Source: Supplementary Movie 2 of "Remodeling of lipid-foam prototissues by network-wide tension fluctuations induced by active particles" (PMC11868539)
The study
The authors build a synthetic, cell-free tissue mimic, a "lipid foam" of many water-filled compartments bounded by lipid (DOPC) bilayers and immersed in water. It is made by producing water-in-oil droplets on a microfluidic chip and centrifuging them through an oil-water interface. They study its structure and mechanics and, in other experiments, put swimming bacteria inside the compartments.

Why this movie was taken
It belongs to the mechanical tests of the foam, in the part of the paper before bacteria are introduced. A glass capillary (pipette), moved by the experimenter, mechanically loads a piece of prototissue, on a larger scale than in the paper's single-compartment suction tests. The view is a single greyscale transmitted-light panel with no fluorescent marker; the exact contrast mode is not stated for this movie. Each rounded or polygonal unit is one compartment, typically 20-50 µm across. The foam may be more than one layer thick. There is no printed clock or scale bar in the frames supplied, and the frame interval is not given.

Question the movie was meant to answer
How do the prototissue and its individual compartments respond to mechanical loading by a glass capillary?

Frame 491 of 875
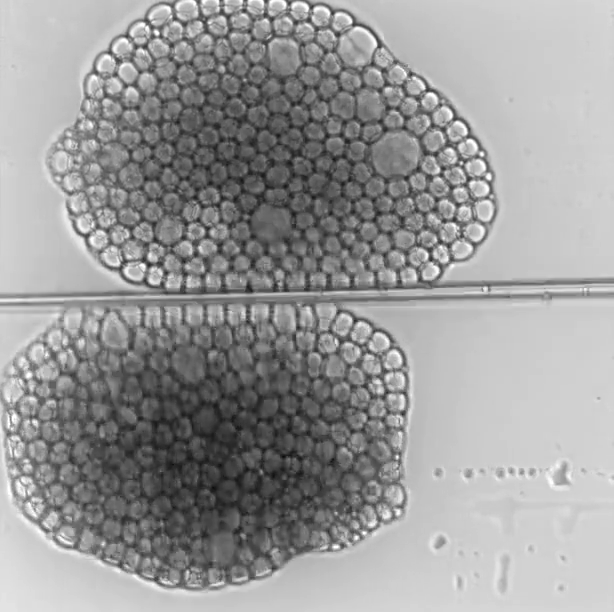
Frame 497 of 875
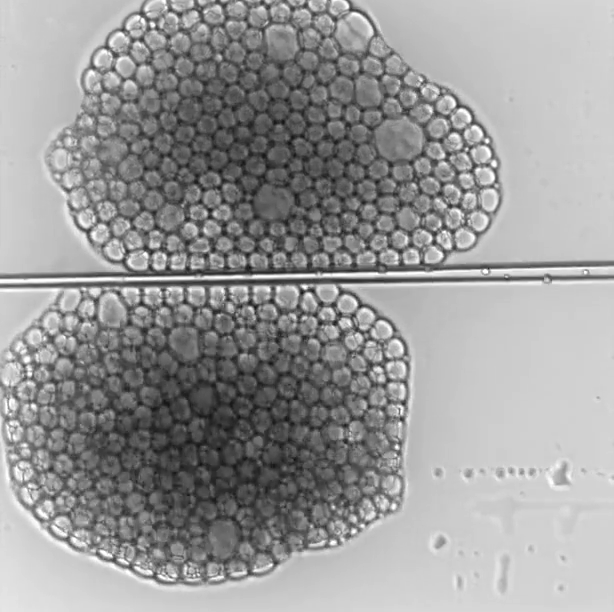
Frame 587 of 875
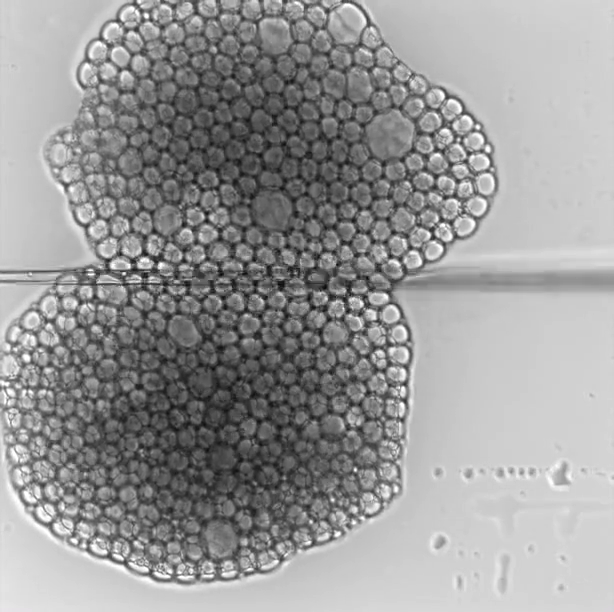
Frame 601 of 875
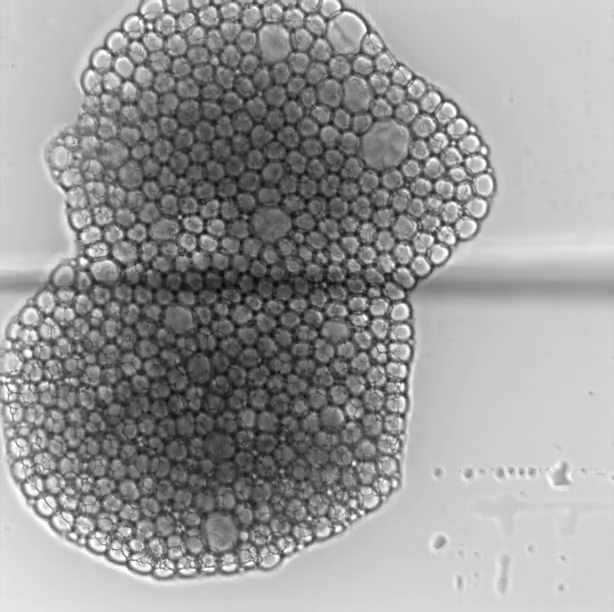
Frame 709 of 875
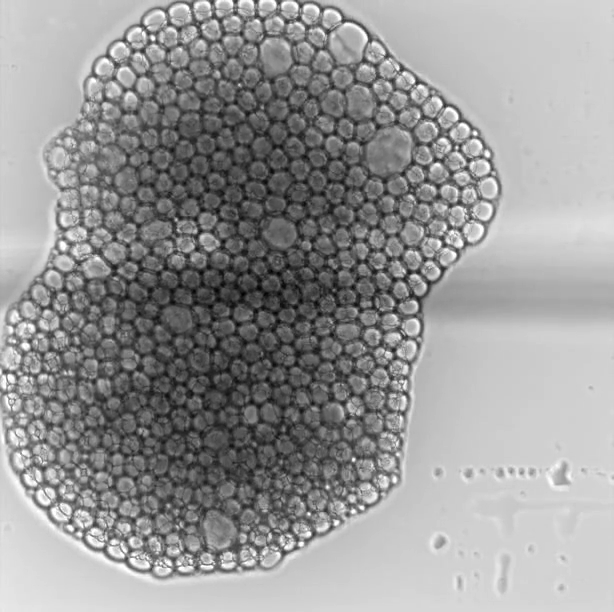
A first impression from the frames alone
The cut foam closes as the glass lifts out, and the neck then keeps widening. Seen: closure follows the departing capillary from right to left, rows from both faces pack across its path, and the neck goes on widening after the glass is far out of focus. The later widening, with no visible moving tool, suggests an internal drive such as adhesion or membrane tension reducing exposed surface. Inference: the joined walls could be one new shared bilayer, which needs merging of membranes, or two bilayers pressed together. Similar packing in this view does not distinguish them. Elastic release of the compressed upper piece contributes to the first approach, so only the later widening isolates adhesion.

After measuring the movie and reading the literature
Cut lipid foam rejoins and pulls itself together
In one movie, when the glass rod that split a synthetic lipid foam is lifted away, the halves rejoin, the upper half is briefly stretched as if the new seam pulls on it, and the waist widens slightly further after the rod stops moving.

The decisive tests cannot be run here: the healed pieces were not pulled apart, no dye marks the halves, there is no depth, and the glass was never withdrawn without prior compression. This is one rejoining in one foam, and neither other movie contains a cut.

The observation is confirmed. A foam was split by a glass capillary, its halves held against the glass, and the glass lifted. The halves close roughly from right to left between frames 561 and 591, mostly following the tilt of the glass, and rows from both faces pack into its path.

The waist grows from about 306 to 425 px. The glass is still moving until about frame 625, and 85% of widening comes before that. The remaining 18 px, 4.4% of width, is real and ends by 765: debris is still to 0.3 px, the notches move outward, the two centres approach, and projected area is unchanged.

The reader held that elastic release spoils the early phase, so only late widening isolates adhesion. That is too strict, though the early evidence is limited. Relative to its free state, the half of the upper piece away from the seam was compressed 3.4% under the glass. It passed rest length at 587 and was stretched 2.6-3.0% at 595-601 (24 of 28 patch pairs; intervals exclude zero), while narrowing sideways. The same piece had been released from the same glass earlier without forming a seam, and then it crept back to rest without overshoot. Against this, over the whole upper piece the overshoot is smaller and its interval includes zero, and about 1% stretch may persist to the end, so rearrangement may have changed the rest length.

The overshoot and the late widening are seen; the cause is inferred. The likeliest is tension-driven coalescence: the seam pulls because shared contacts replace exposed faces. Sideways drag by the glass is unlikely, since its shadow moves slightly up while the piece moves down. Lift out of plane, or suction as the glass leaves, is not excluded for the early overshoot, but cannot drive widening once the glass is still. Whether the joined walls are one shared bilayer or two apposed ones cannot be told.

The paper already reports this event as self-healing with T1 transitions, with Fig. 2a taken from this movie. It does not plot waist growth or strain. The nearest outside paper opened, PMC7387529, describes surface-tension-driven neck growth in fusing cell spheroids. What is left as new is modest: late widening with a still glass, and a one-event sign that the fresh seam carries load.

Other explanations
(1) Elastic release alone. Seen for the first approach (-0.034 to about 0 by 587). It does not predict the overshoot, and the matched release without a seam shows none (0 of 1). It does not explain a waist that widens as centres approach. Sole cause: about 0.05. (2) Drag by the leaving glass, or suction of water into the space it leaves. Sideways drag is unlikely for the upper piece: the midpoint of the glass shadow stays at y=267-271 in 579-601 and later shifts slightly up (262 at 649), whereas the piece moves down. Lift out of plane and suction are untested and the control does not exclude them, since there the glass moved sideways, not up. Main cause of the overshoot: about 0.25; of widening after 625, when glass is still: about 0.03. (3) Rest length changed by rearrangement under load between 471 and 601. Untested; about 0.15 as a main contributor to the overshoot. (4) Overlap or slumping of layers without joining. Interdigitation in plane and constant late area argue against it; no depth data; about 0.08. (5) Drift, focus or fading shadow. Rejected for the late phase by debris and by moving compartments; neck widths at 559-587 remain uncertain. Rivals may act together.

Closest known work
PMC11868539 (source, opened): the same event; reports resealing and T1s, not neck kinetics or strain. PMC7387529 (opened), the nearest outside paper: neck growth of fusing cell spheroids fitted with an exponential liquid-drop model driven by surface tension; same kind of neck relaxation, but living spheroids over 48 h, no cut. PMC13351756 (opened): adhesive droplet emulsions under shear, strain split into shape change and T1s; same yielding physics, no rejoining in passages read. PMC13237145 (not opened, abstract opening only): robust water-stable prototissues. Left as new: the late waist widening with still glass, and the strain overshoot on joining. Eight searches of titles and abstracts found no cut-and-rejoin kinetics for a lipid foam.

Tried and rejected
First outline mask included the glass edges and was replaced. First tracking script crashed. Drift (debris) and spreading (area) rejected for the late phase. Elastic release as sole cause rejected by the matched release without a seam, which was added after the first version of this report. The overshoot over the whole upper piece (y 60-240) has intervals that include zero. A check, with fewer patches by a completeness filter, gave similar far-half values (+0.021 at 591, +0.028 at 601). Two large compartments: 173.9 px free, 167.2 held, 183.7 at 591, 176.9 at 703; one of them lies near the seam. Lower-piece marker lost before 491, so no free reference there. My earlier statement that the glass shows no sideways shift is narrowed: its shadow midpoint drifts from about 271 to 262.

